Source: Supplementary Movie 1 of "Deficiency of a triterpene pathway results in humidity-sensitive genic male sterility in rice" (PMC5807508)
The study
The authors study OsOSC12, an oxidosqualene cyclase gene expressed in the anther. They compare wild-type (WT, cv. Zhonghua11) plants with mutants, and test pollen behaviour under different relative humidity (RH). E157 carries a mutation giving a premature stop codon in OsOSC12.

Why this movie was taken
It is part of the description of pollen on the stigma. In this assay, excised pistils stand upright on agar, are dusted with pollen from a freshly dehiscing anther and are followed by light microscopy; there is no fluorescent marker. Left panel WT, right panel E157. The paper does not spell out the pollen and pistil genotypes for each panel beyond these labels. The text gives 30–60% RH for the ordinary assay; a humidifier gives high RH. A red label, "High humidity treatment (>80%)", is on the E157 panel in the last frame but not the first; when treatment starts is not stated. One image every 2 s for about 10.7 min, played at 10 frames per second; printed clock in min:s. Scale bar 50 µm.

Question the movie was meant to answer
How do WT and E157 pollen grains behave on the stigma over time, and does humidity make a difference for E157?

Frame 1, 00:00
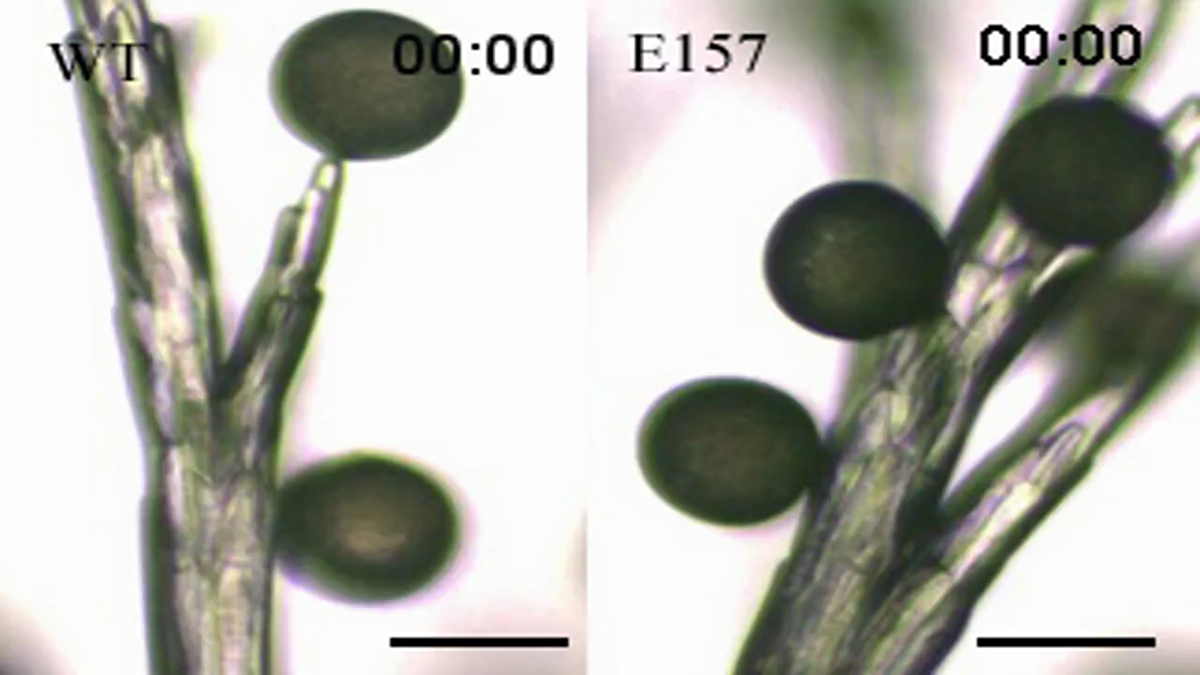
Pollen grains have just been handed to a rice stigma, and the first thing that matters is water. The feathery stigma is built of branches of elongated cells ending in finger-like papillae. In grasses this stigma is dry, and the pollen is shed still hydrated and metabolically active (PMC12008421), so a grain can lose water fast to dry air while it can gain it only through a small contact site. In other work, normal rice grains first exude droplets of fluid, rock on them and settle onto a liquid foot before the tube emerges, typically within minutes (PMC12008421). Oxidosqualene cyclases make triterpene or sterol skeletons; an anther-expressed one could plausibly shape the lipid-rich pollen coat, which governs adhesion and water exchange. E157 therefore tests whether losing OsOSC12 upsets this balance, and raising humidity tests whether slower water loss can compensate.

At the start, both genotypes have made contact: one WT grain touches a papilla tip and another the side of a branch, while three E157 grains rest against their stigma. All are dense and slightly oval, roughly 40–50 µm across, with no visible tube. E157 grains look neither collapsed nor clearly smaller, arguing against gross malformation. Time since landing is unknown, so some exchange of water may already have occurred. No humidity label is present yet.

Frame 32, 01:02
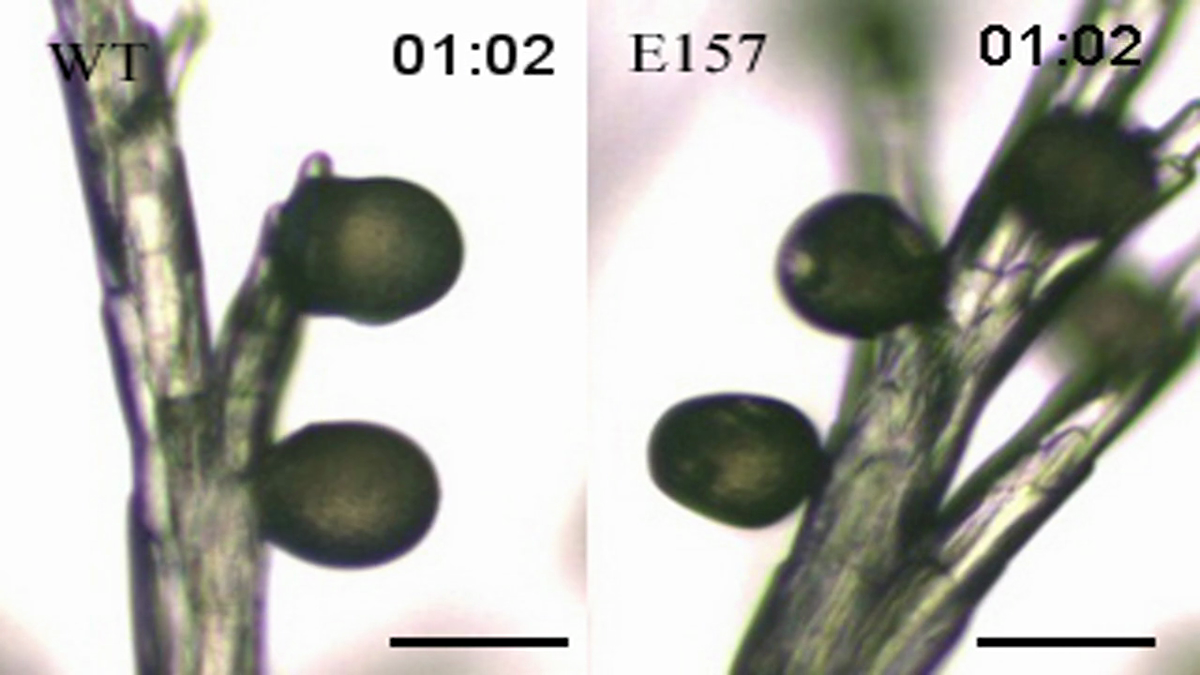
The two genotypes' water balance is already diverging: the WT grains settle onto the stigma while the E157 grains steadily lose volume. The lower E157 grain shrinks smoothly from the first seconds, its short axis falling from about 41 to 37 µm by 01:02, and by 00:30–00:40 its outline flattens and becomes angular. Bright patches appear in the dark cytoplasm from about 00:50. Evaporation probably outpaces uptake, so turgor falls and the wall buckles; the patches could be dents in the wall or cytoplasm pulling away from it. Contacts stay narrow, and with no humidity label this is presumably ordinary dry air.

The upper WT grain stands on the papilla tip until 00:28 and has swung onto its flank by 00:30. At 00:34–00:36 several rounded bumps stand on its outer face; they are gone by about 00:42, while its contact spreads down the papilla into a wide foot. This matches the fluid exudation, rocking and foot formation described for normal rice pollen (PMC12008421), though wall wrinkling could also give bumps, and it would widen the route for water entry. From 00:58 the lower WT grain starts to roll as well, carrying a small peak, perhaps its aperture, toward the stigma as its contact begins to broaden. Neither genotype shows a tube, so the difference precedes visible germination.

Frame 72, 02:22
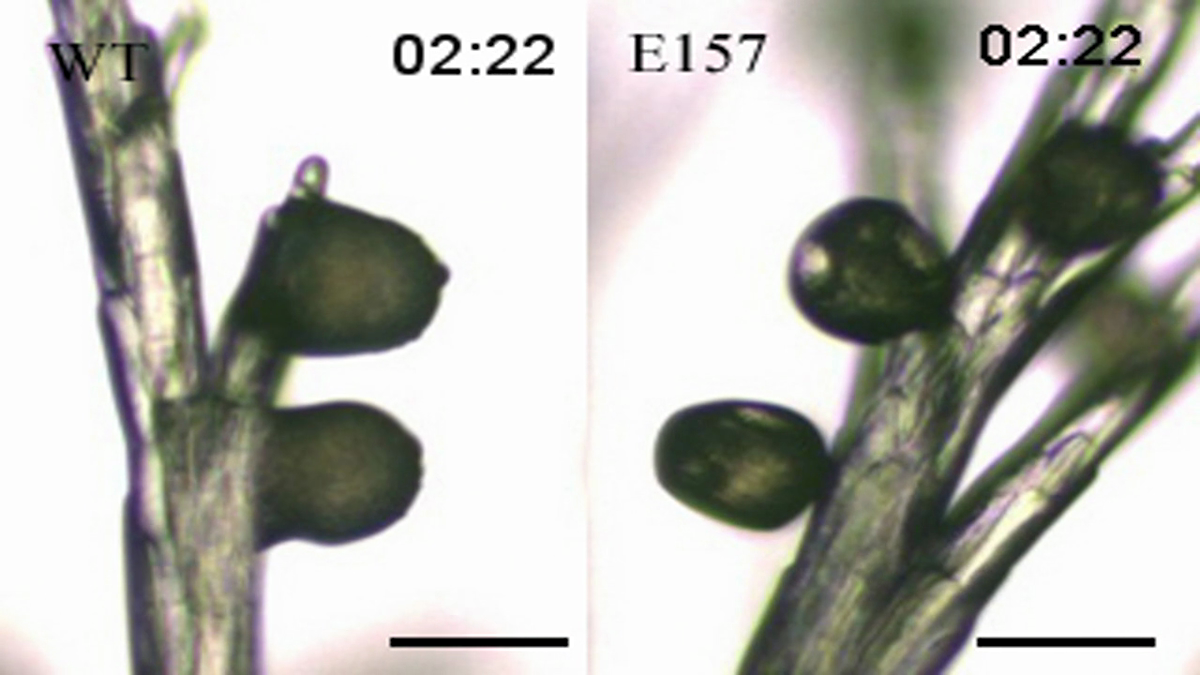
The WT grains are now coupling to the stigma over a broad area, which the E157 grains have not achieved. The lower WT grain finishes a short roll: its upper peak moves against the branch, a small point shows on its free end at 01:06–01:14 and fades by about 01:26, and its narrow contact has mostly widened by 01:16. Its thickness falls about 7% from the start, to 40 µm, so WT also gives up some volume or is drawn out as the foot forms. By 02:22 both WT grains flare into the stigma. These concave flanks look like menisci, and exuded pollen fluid, with coat material and perhaps stigma surface fluid, is probably wetting the junction and opening a wider path for water.

Small bumps appear on both WT free ends after about 01:40. On the upper grain a knob emerges at 01:42 and grows into a rounded bead standing about 1.5 µm proud by 02:22. Because the lower grain has several bumps, a tube is not the likeliest reading; beads of exuded fluid, slight wall wrinkling, or an aperture rim or lid are alternatives.

The lower E157 grain shrinks only a little more, to a short axis of about 36 µm. Normal rice grains also lose about 15% of their volume in the first two minutes (PMC12008421), so loss alone is not diagnostic; the missing foot is. The bright patches sharpen and begin to show in the third grain. There is still no humidity label.

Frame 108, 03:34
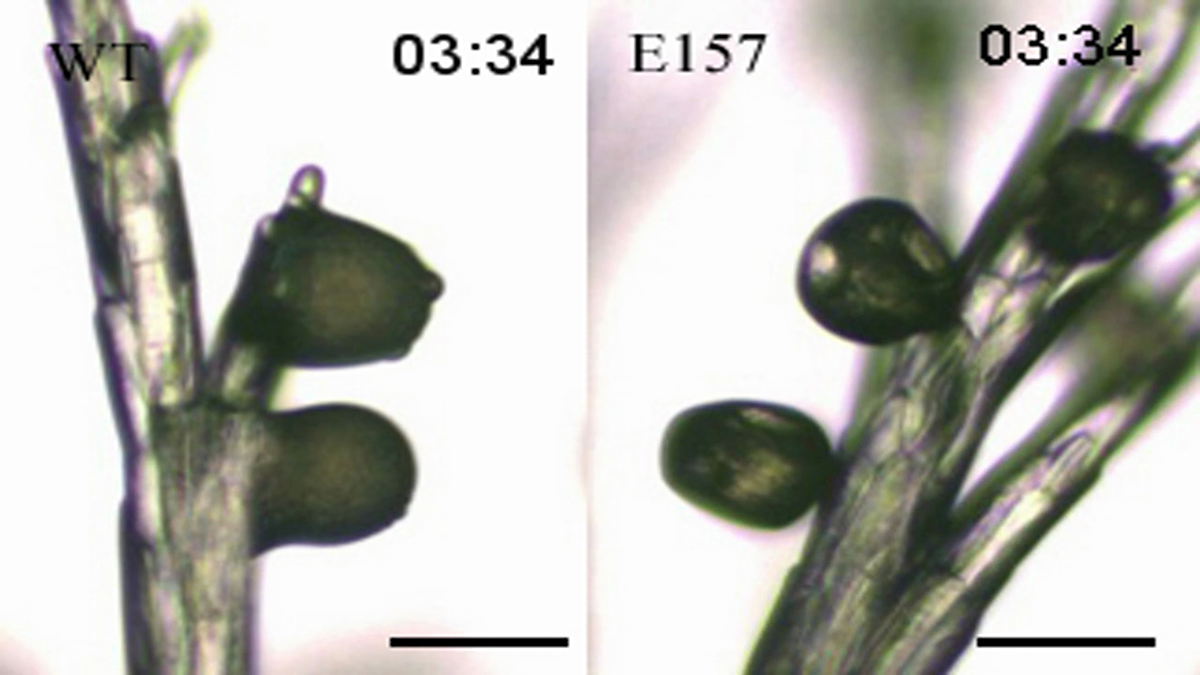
The two WT grains, alike until now, begin to differ at their free ends, while the E157 grains stay arrested in their dehydrated state. The lower WT grain loses most of its bumps by about 02:46–02:58 and becomes a smooth dome with one small bump low on its flank. Its size barely changes, so beads of exuded fluid may have merged into a film, or water entering through the broad foot may be tightening a slightly wrinkled wall; a small rotation could also hide the bumps.

The upper WT grain becomes more angular as a second corner forms below its knob. The knob holds at about 1.5 µm above the outline. It may be a bead of fluid, or the wall between may be sagging from local water loss and leaving a stiff aperture rim or lid proud. It has not elongated like a tube, so germination is not shown. The two WT grains are also slowly closing on each other, the gap between them narrowing from about 13 to 10–11 µm.

E157 grains hold their size, narrow contacts and bright patches, implying that water loss and uptake now roughly balance at low hydration. Normal rice grains regain part of their early loss after the first two minutes (PMC12008421), which these do not. No humidity label has appeared.

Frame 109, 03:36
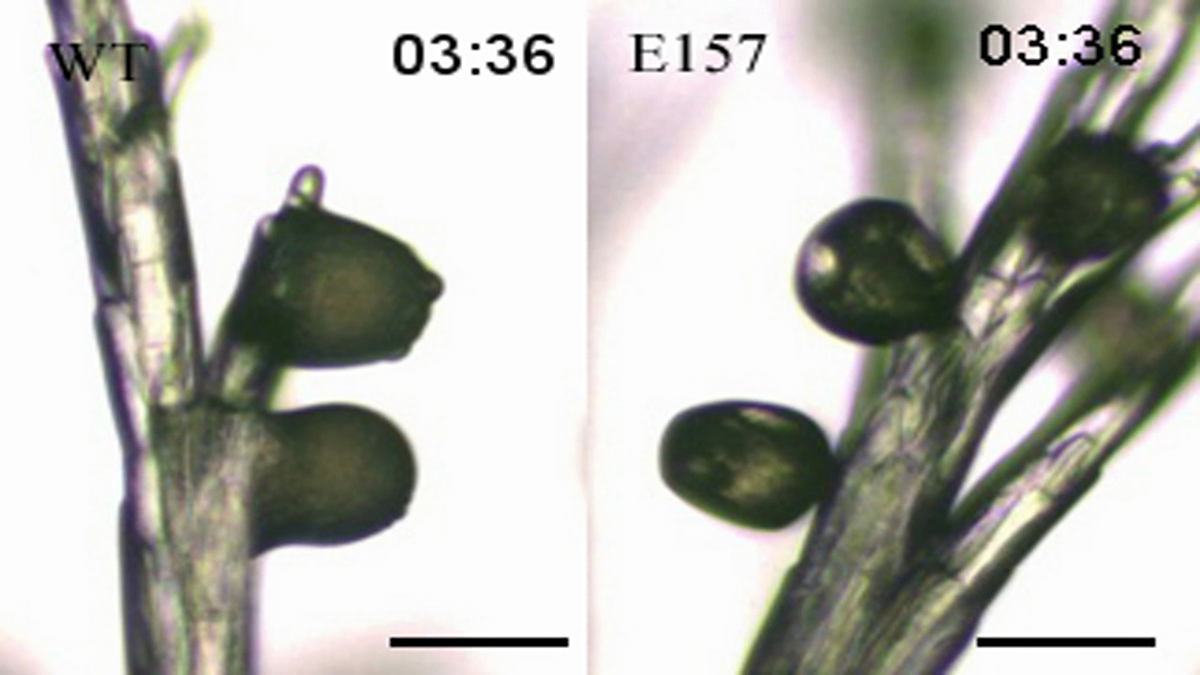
Neither genotype's water balance changes visibly over these two seconds. The E157 grains keep the same outlines, narrow contacts and bright internal patches, so they neither collapse further nor refill; the patches look marginally softer, but a slight focus change would do that, and the outlines show no swelling to support rehydration. The WT grains stay broadly seated on the stigma, the upper one with its knob and angular free end, the lower one as a smooth dome with its single small bump, and no tube emerges from either.

This stillness is expected, because the earlier shape changes took tens of seconds. It remains compatible with the E157 grains sitting near a balance between uptake and loss at low hydration, though two seconds is too short to test that. No humidity label has appeared, so any rescue by moist air has yet to be seen.

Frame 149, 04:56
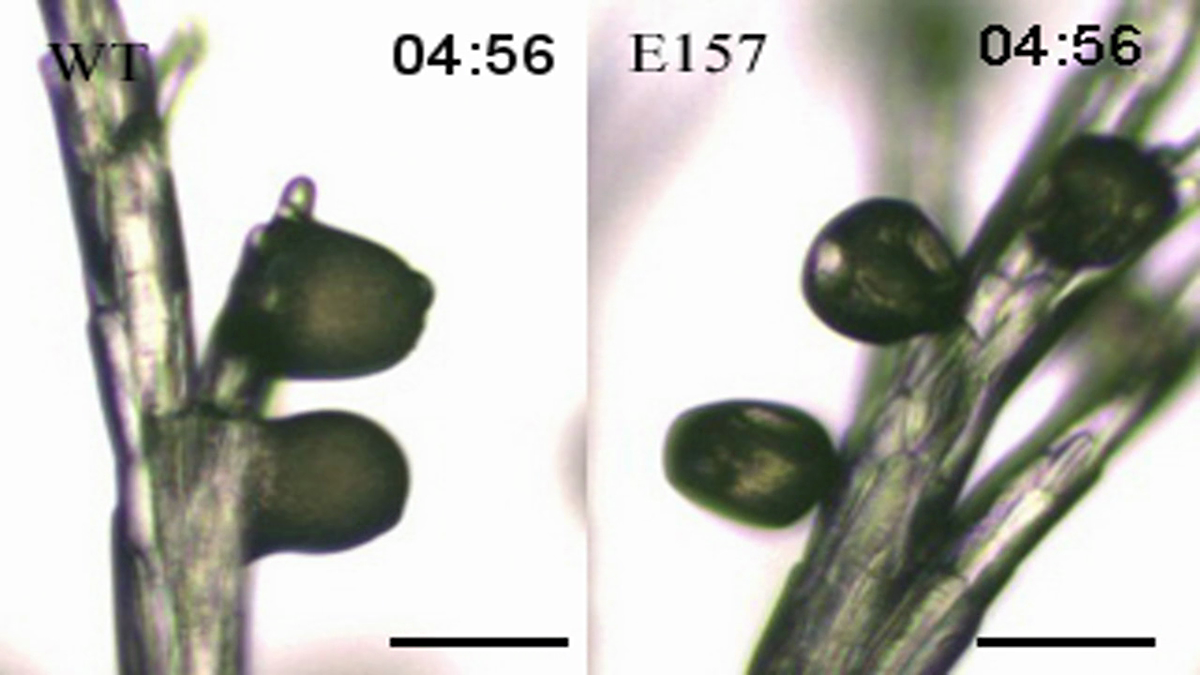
The upper WT grain's free end begins to lose its relief, following the lower grain by roughly a minute or more. Its knob stays a distinct bead to about 04:00, then becomes broader and lower by 04:10–04:16, and at 04:56 it still projects as a blunt hump; the corner beneath it persists until 04:42 and has softened by 04:56. The grain's overall size barely changes. A bead of exuded fluid spreading into the surface film would look like this, and so would a modest gain of water pushing a sagging wall outward around the aperture. Either reading weakens the idea of an aperture lid lifting or a tube starting, since both should make the knob more prominent, although slight rotation could also hide it. The lower WT grain keeps its broad seat and nearly smooth dome, and the gap between the two WT grains narrows further, to about 9 µm.

The E157 grains do not refill. Their sizes and narrow contacts hold, the lowest grain's outline becomes slightly more angular, and patches grow clearer in the third, though better focus may contribute there. They still appear trapped at low hydration, with no humidity label and no tube in either genotype.

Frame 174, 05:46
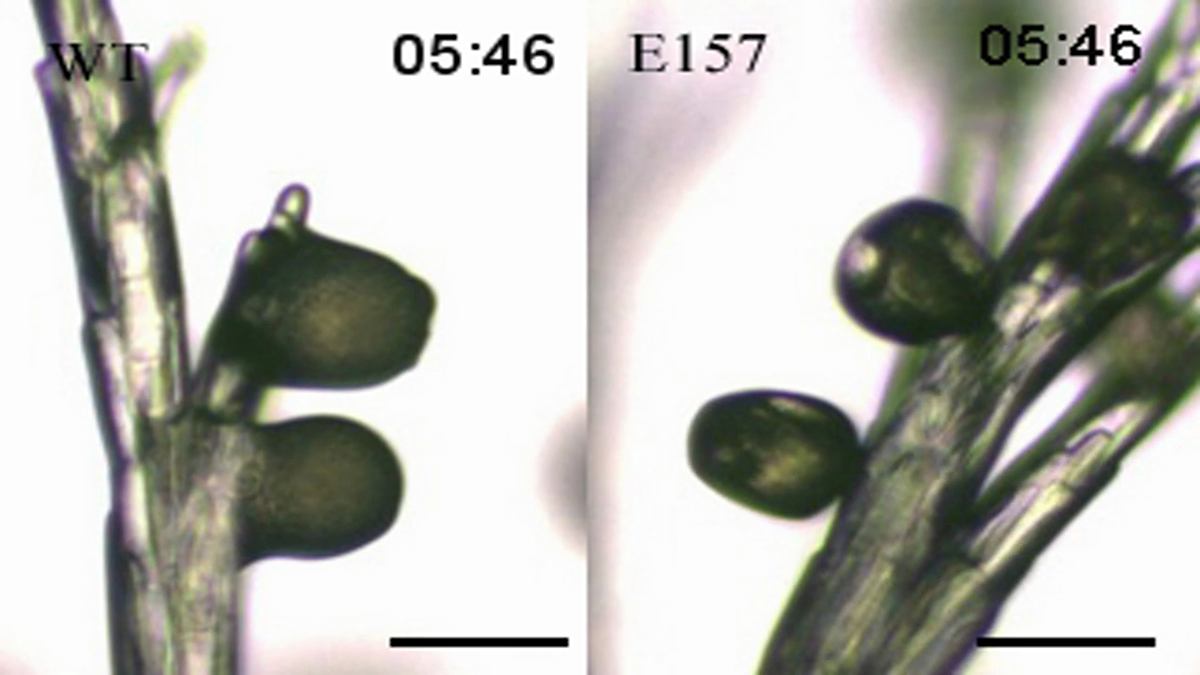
The upper WT grain is still slowly smoothing its free end, while the E157 grains remain stuck in their shrunken state. The WT grain's blunt hump becomes less prominent through this interval and by 05:46 is a low shoulder. With overall size nearly constant and the broad foot maintained, slight wall tightening around the aperture or spreading of a fluid bead remain plausible, although a small rotation could contribute. The lower WT grain stays a smooth dome, and the gap between the pair is now about 7–8 µm. A growing tube should lengthen the knob, so its retreat argues against emergence there; a tube entering at the hidden contact face cannot be excluded.

The E157 stigma branch shifts, probably by bending or drifting, and carries its grains along without dislodging them. Adhesion therefore holds even though hydration does not recover: the two clear grains keep their size, narrow contacts and bright patches. The third blurs as it leaves focus, so its fading patches do not show rehydration. No humidity label is present.

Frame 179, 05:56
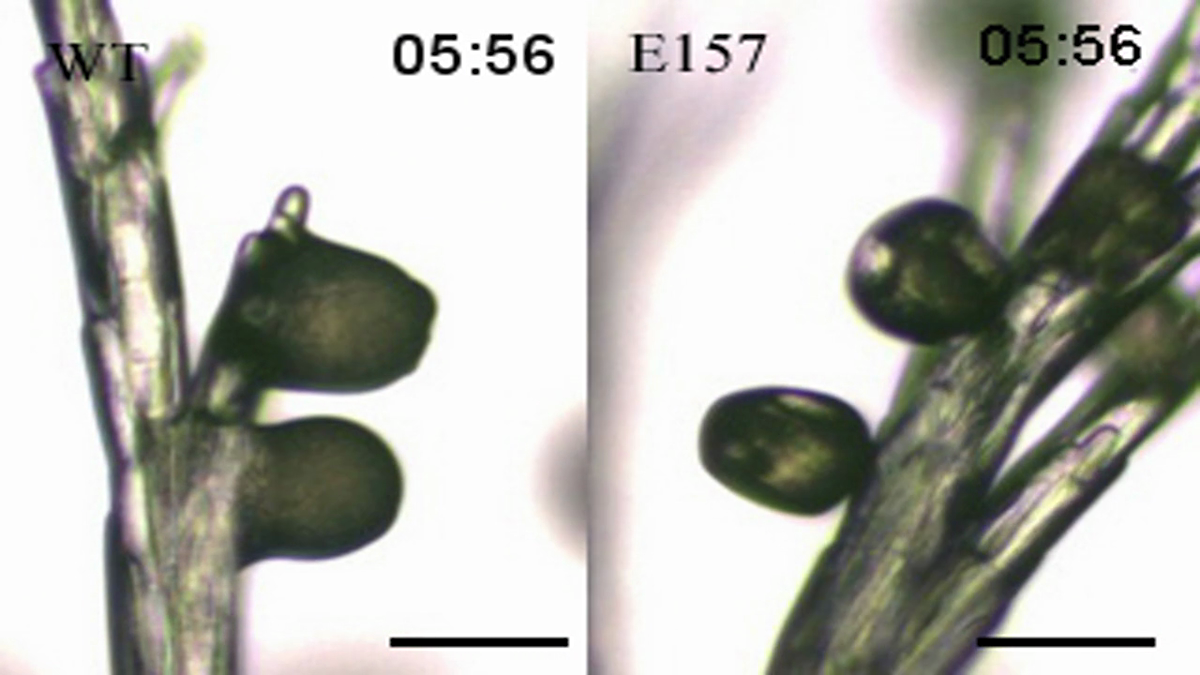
Neither genotype's hydration state changes visibly over these ten seconds. The E157 grains keep their shrunken size, narrow contacts and bright patches, so water uptake still shows no sign of overtaking loss. Slight softening and sharpening of the patches follows the focus, without any swelling of the outlines to suggest refilling.

The E157 stigma branch continues the sideways movement noted earlier, by roughly 3 µm, and its attached grains travel with it. Their small contacts therefore still hold, which fits a defect in water balance more than a failure to adhere. The branch may be bending as its own cells lose or gain water, but air movement or drift of the pistil could look the same, so it cannot be read as the start of humidity treatment, and no label is present.

The WT grains remain full and broadly seated, the upper one with its blunt shoulder and the lower one as a smooth dome. No tube is visible in either genotype.

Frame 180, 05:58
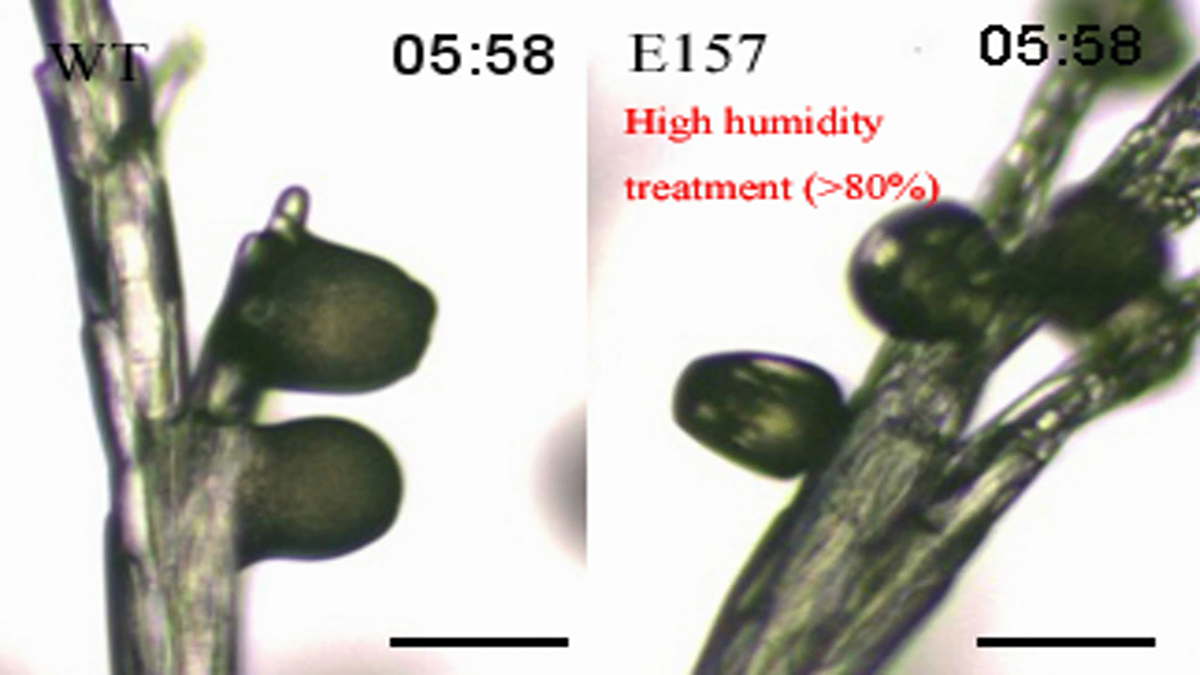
The E157 grains now enter the rescue test: the label for humidity above 80% appears, so evaporation from them should slow while the stigma's supply continues. They begin it still dehydrated. The lower grain keeps its angular outline and narrow contact, with streaky bright patches and a short axis of 33–35 µm, if anything slightly slimmer, and the upper one shows no swelling.

The E157 panel probably resumes after a pause rather than two seconds later. The stigma has moved about 10 µm and turned, so the upper grain now overlaps the branch more, and its outer branches, smooth and bright just before, look shrunken and granular, as though their cells had lost water. Cells are unlikely to change that much in two seconds, whereas stopping to set up the humidifier would allow it. If so, the printed clock understates the time spent dry, and the stigma may have become a poorer water source. The overlap of the upper grain is probably a change of view, not the broad foot seen in WT. All three grains remain attached.

The WT grains, which carry no humidity label, change smoothly and remain the ordinary-air comparison. No tube is visible in either genotype.

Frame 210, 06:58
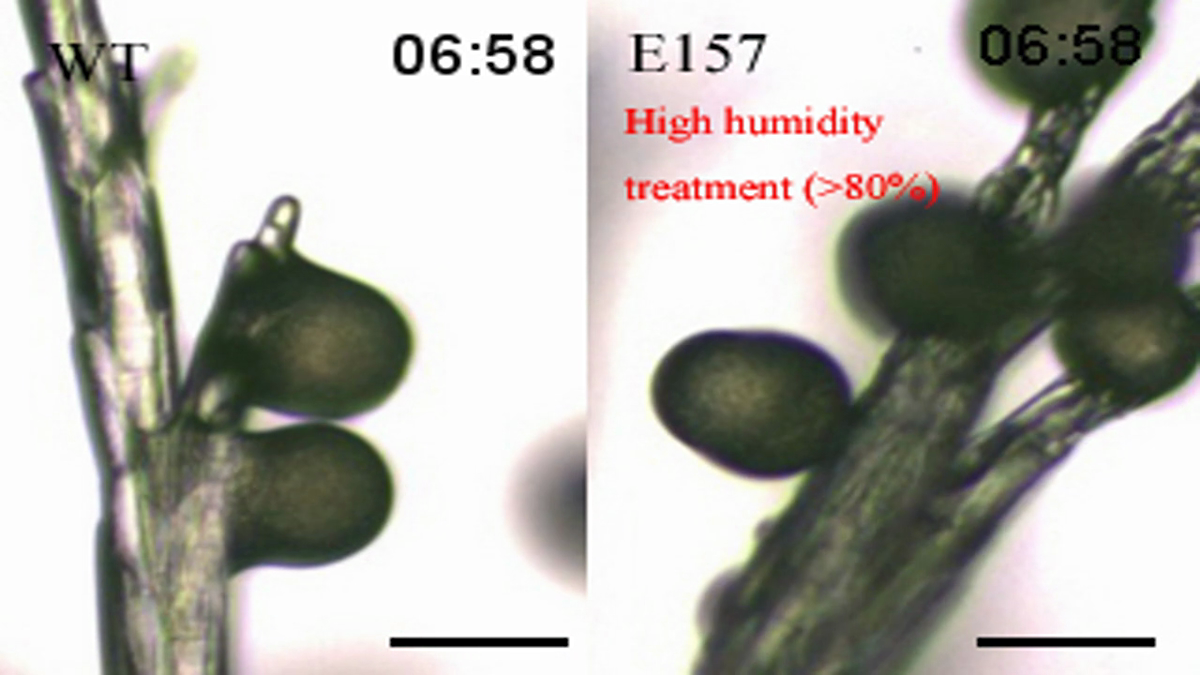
The E157 grains rehydrate within about 15 s of the humidity label, so their dehydration was reversible, and liquid water arrives in the same seconds. Patches start fading at 06:06 as clear, rounded droplets form on the stigma, and at 06:10 one sits on the lower grain's free end. By 06:12 the droplet has gone, the grain's facets have rounded and it is nearly evenly dark; the upper grain has lost its patches too. The lower grain's short axis grows from about 33 to 39–40 µm by 06:18; then it lengthens more slowly to about 55 µm, with a passing blunt point at its free end. Refilling cytoplasm probably pushes the buckled wall outward, while a water film may help smooth the outline. The droplets are probably condensed water and mostly disappear by 06:58. Condensed water may thus have supplied the grain directly, so vapour alone is not shown to suffice. The grain refills without WT's broad foot.

The upper WT grain loses its remaining shoulder between about 06:22 and 06:46 and thickens by roughly 3%, consistent with a tightening wall. Over the same time it swings down toward its neighbour: the gap closes from about 7 µm to less than 1 µm by 06:46, leaving an opening near the stigma. No tube is visible in either genotype.

